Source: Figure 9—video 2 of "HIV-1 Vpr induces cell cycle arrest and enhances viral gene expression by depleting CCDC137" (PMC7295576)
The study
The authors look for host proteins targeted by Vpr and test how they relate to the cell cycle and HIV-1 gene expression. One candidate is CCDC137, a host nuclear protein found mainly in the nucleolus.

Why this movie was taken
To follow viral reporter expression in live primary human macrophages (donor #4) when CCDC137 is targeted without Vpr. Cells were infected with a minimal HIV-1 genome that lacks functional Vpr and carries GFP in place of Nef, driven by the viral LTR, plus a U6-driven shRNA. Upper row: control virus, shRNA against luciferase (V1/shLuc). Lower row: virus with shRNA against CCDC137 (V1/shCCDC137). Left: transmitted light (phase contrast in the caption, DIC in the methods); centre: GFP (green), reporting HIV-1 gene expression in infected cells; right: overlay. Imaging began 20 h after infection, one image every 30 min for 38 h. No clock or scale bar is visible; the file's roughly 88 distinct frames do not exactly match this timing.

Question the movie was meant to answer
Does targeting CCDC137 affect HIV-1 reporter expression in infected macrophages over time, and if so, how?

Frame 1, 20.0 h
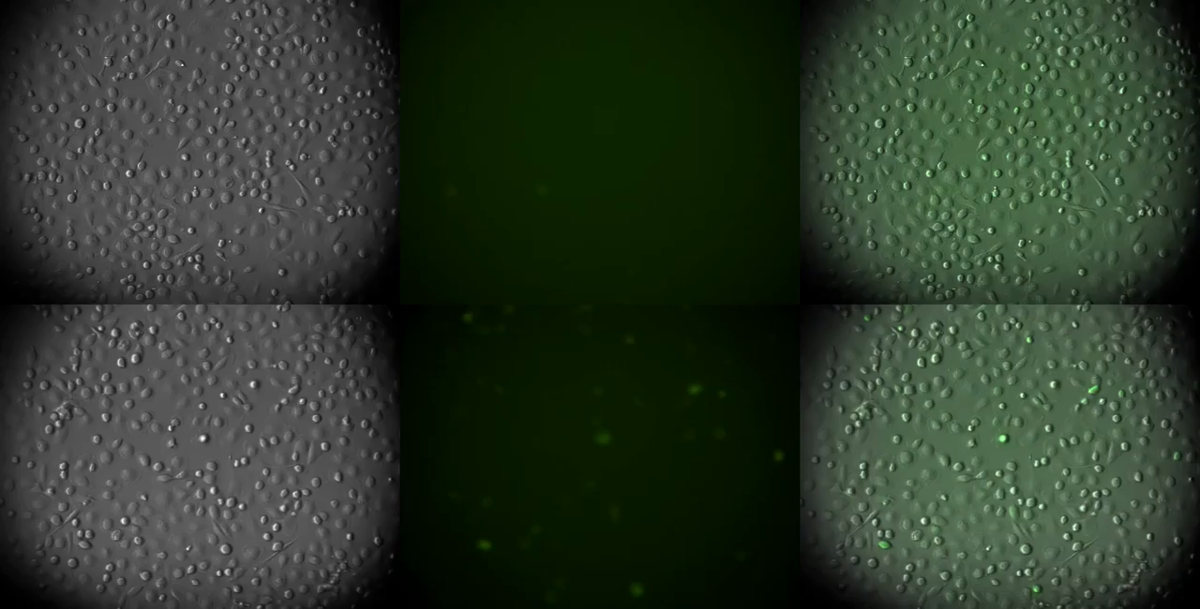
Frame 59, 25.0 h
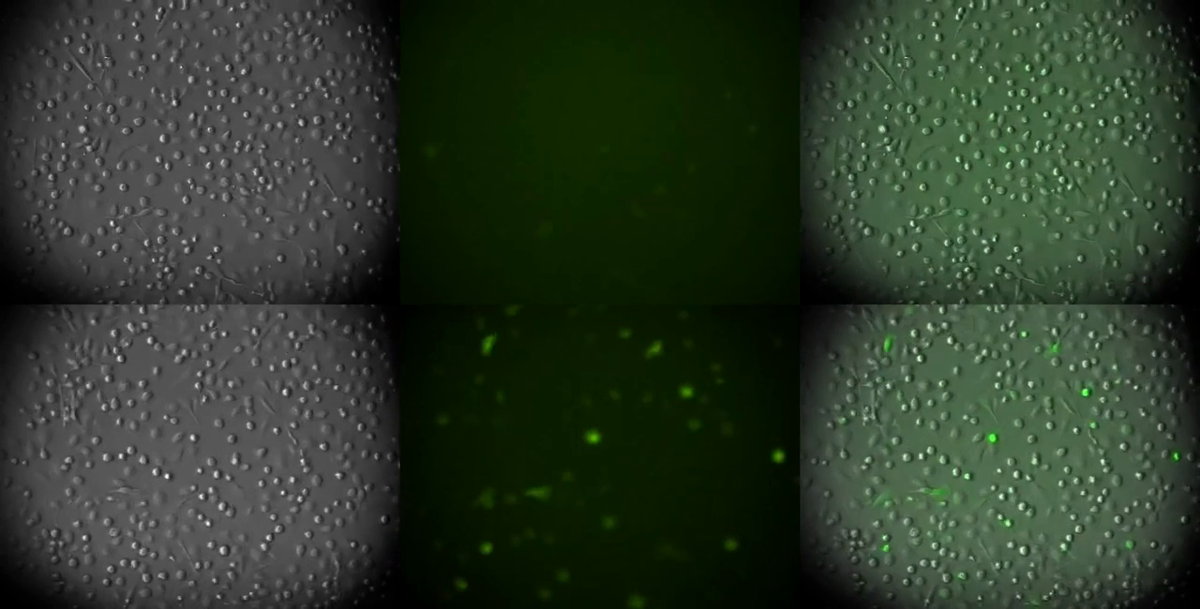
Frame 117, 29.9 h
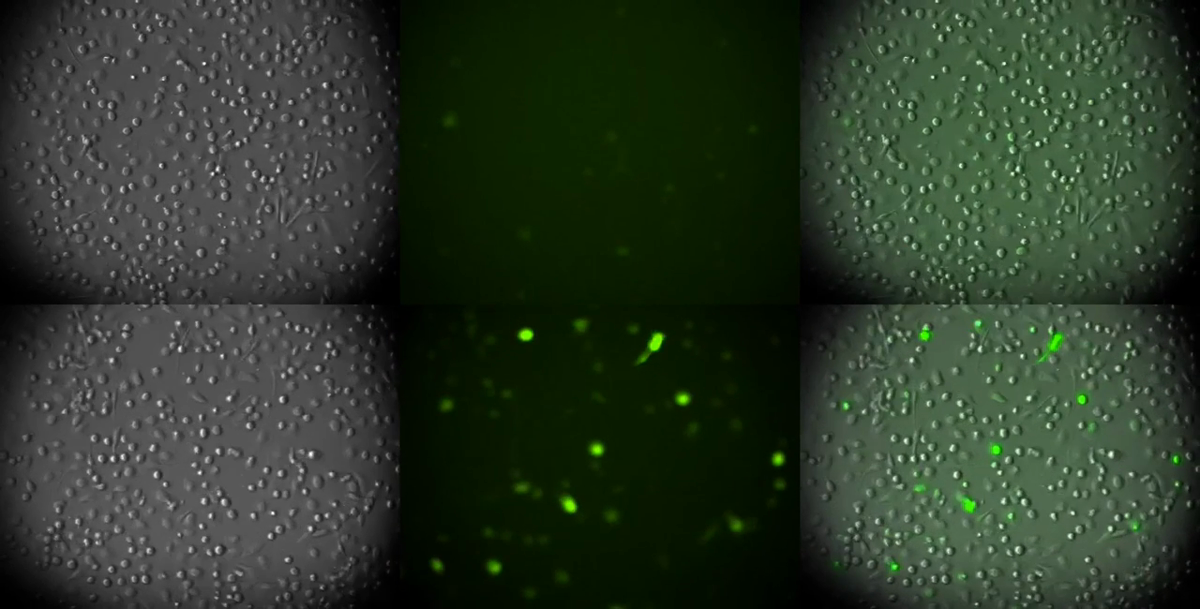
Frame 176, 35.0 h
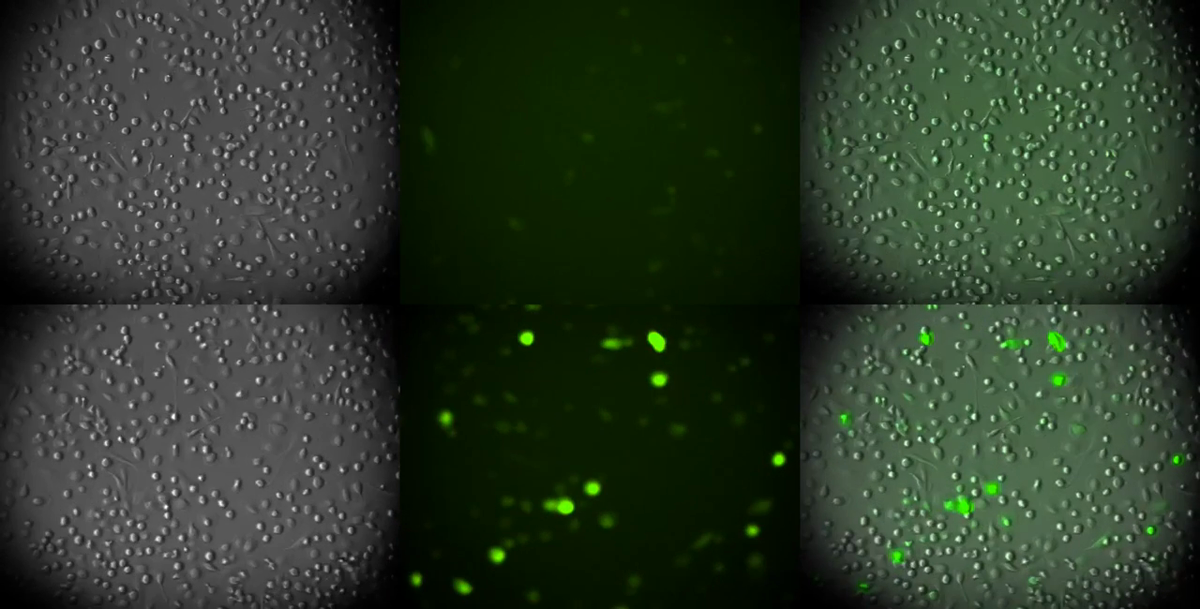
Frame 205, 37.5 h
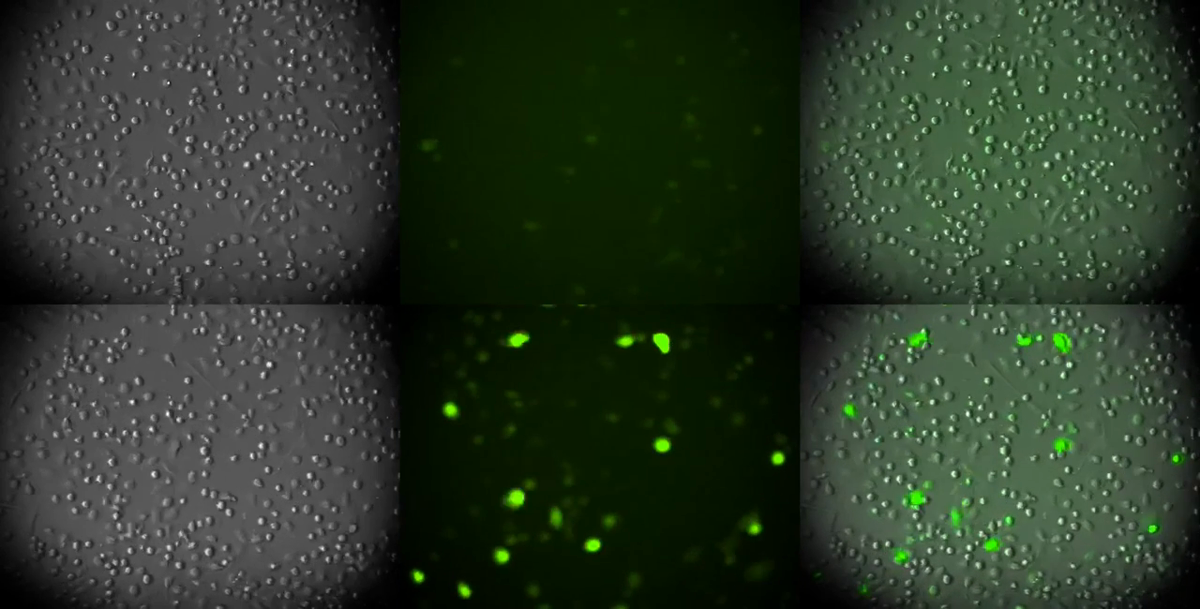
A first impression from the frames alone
The expression gap lies mostly in GFP per cell, not in how many cells are positive. Seen: by 58 h the shCCDC137 field has about 60 positive cells and the shLuc field about 35, yet the notes put summed GFP at least 16-fold apart, with saturation hiding more. Inference: at low dose, extra virus should mainly add positive cells. A gap carried by output per cell therefore fits a change in transcriptional burst size, Tat feedback or RNA/protein yield better than more cells switching on. Caveat: the detection threshold truncates weak cells, and multiple proviruses per cell could also raise output.

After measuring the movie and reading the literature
Knockdown makes infected cells brighter, as already published
Late in the movie, infected macrophages carrying the CCDC137 knockdown glow on average about seven times brighter than control infected cells while being under twice as numerous, because about a third of them are very bright, and the source paper already shows higher expression per infected cell.

Macrophages infected with the CCDC137 knockdown virus are on average brighter than control infected cells and only modestly more numerous by the end. At 58 h there are 76 v 43 positive cells; mean GFP per cell differs 7.4-fold (interval 4.7-11.2) and summed GFP 13-fold, so about 78% of the log gap is per cell. Cell density is equal and the result survives threshold changes.

The claim must be narrowed. It concerns the mean, late, in one field per condition. Half of the knockdown cells (39 of 76) lie within the control range; 23 of 76 outshine every control cell and carry 85% of the light. At 20 h the gap was mostly in counts (2 v 23), and the count ratio then fell to 1.8, probably because dim control cells become detectable late. Nineteen knockdown cells are clipped; without them the ratio is 2.1.

The second knockdown donor agrees in the mean (15.7-fold, 13 v 18 cells) but not by rank test (p=0.12). Of two Vpr movies, one agrees clearly and one weakly.

On cause, a pure increase in cell number cannot supply the bright tail: 36 knockdown cells against 3 controls pass one cut, 28 against 1 the next. Random infection at these positive fractions predicts only 1.07 v 1.15 proviruses per positive cell, but proviruses were never counted and no dose series exists. One multiplier for all cells roughly fits the late tail, yet its fitted value drifts between 15 and 21 here and up to 31 in the other donor, so I leave it as a possibility.

The step to burst size over more switching on is not supported. GFP adds up over many bursts, and published LTR work shows that burst frequency also raises mean expression. The movie cannot separate these from Tat feedback or RNA yield.

The source paper already has the core. It plots MFI gated on infected cells (Fig 9C; supplement 3C), prints percent positive of 5.85 v 8.59 and 7.97 (supplement 3B), shows about ten-fold more RNA per single cell by FISH (Fig 9E), and concludes an effect on transcription or RNA stability. Those are better measurements than this clipped movie.

What is left is the timing of the count-to-brightness handover and an untested bright minority. Unclipped originals with tracked cells and a control-virus dose series would settle both. I score it low.

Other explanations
1. More virus or more proviruses per cell as main cause, about 8%. For: 23 v 2 positives at the first frame; no provirus counts. Against: equal cell density, and 13% v 24% positive imply about 1.07 v 1.15 proviruses per positive cell if infection is random; paper's flow gives 5.85 v 8.59 and 7.97% positive with two shRNAs. Non-random infection would weaken this.
2. Display scaling, clipping or field choice as main cause, about 7%. For: row backgrounds differ (35 v 28), one field per condition, ratio falls to 2.1 without clipped cells, and donor #3 is not significant by rank. Against: lower row has lower background yet brighter cells; paper's cytometry agrees.
3. Switch-like bright minority, about 10%. For: 39 of 76 knockdown cells overlap controls, 23 of 76 hold 85% of signal; two-component fit slightly preferred here (BIC 159.7 v 163.7) and in Fig 8 video 2 (155.6 v 171.9). Against: clipping piles up a top class; one component preferred in Fig 9 video 1 and Fig 8 video 1; the paper's single-cell FISH shows one broad shifted cloud.
4. Burst size, burst frequency, Tat feedback, RNA stability, or relief of silencing of unintegrated DNA as the route: not separable here.

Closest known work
PMC7295576 (source, opened) is the nearest: same cells, virus and shRNA; higher expression per infected cell at protein and RNA level. Left over: only the time course of the count-to-brightness split, probably a detection effect.
PMC8118623 (opened by passages): Vpr via SLF2 and SMC5/6 raises reporter MFI from unintegrated HIV-1 DNA in T cells; different target.
PMC9040753 (opened by passages): in Jurkat clones Vpr's effect on proviral populations followed the fraction of LTR-active cells, not virus released per active cell; that is selection over weeks, so a loose parallel.
PMC4965078 (opened by passages): LTR burst frequency and burst size both change mean expression.
PMC7946322 (abstract only): ZBTB2 represses HIV-1 transcription, regulated by Vpr. PMC5646755 (abstract only): Tat feedback and bimodal LTR expression. PMC6506760 (abstract only): Vpr proteome remodelling.

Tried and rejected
Thresholds 4-20: conclusion holds. Half-fields: holds with wide spread. Cell density: equal. Recovering clipped signal from the red channel: the red/green ratio is similar in background and clipped cells, so it is display colour only (inference). Excluding clipped cells: effect shrinks to 2.1-fold but remains here; not significant in donor #3 (p=0.76). One fixed gain: fitted value drifts 15-21 here, so not established. Two populations: inconsistent and confounded. More proviruses: Poisson estimate too small. No single-cell tracking was done. Two searches on CCDC137 and HIV returned only the source paper on that protein.

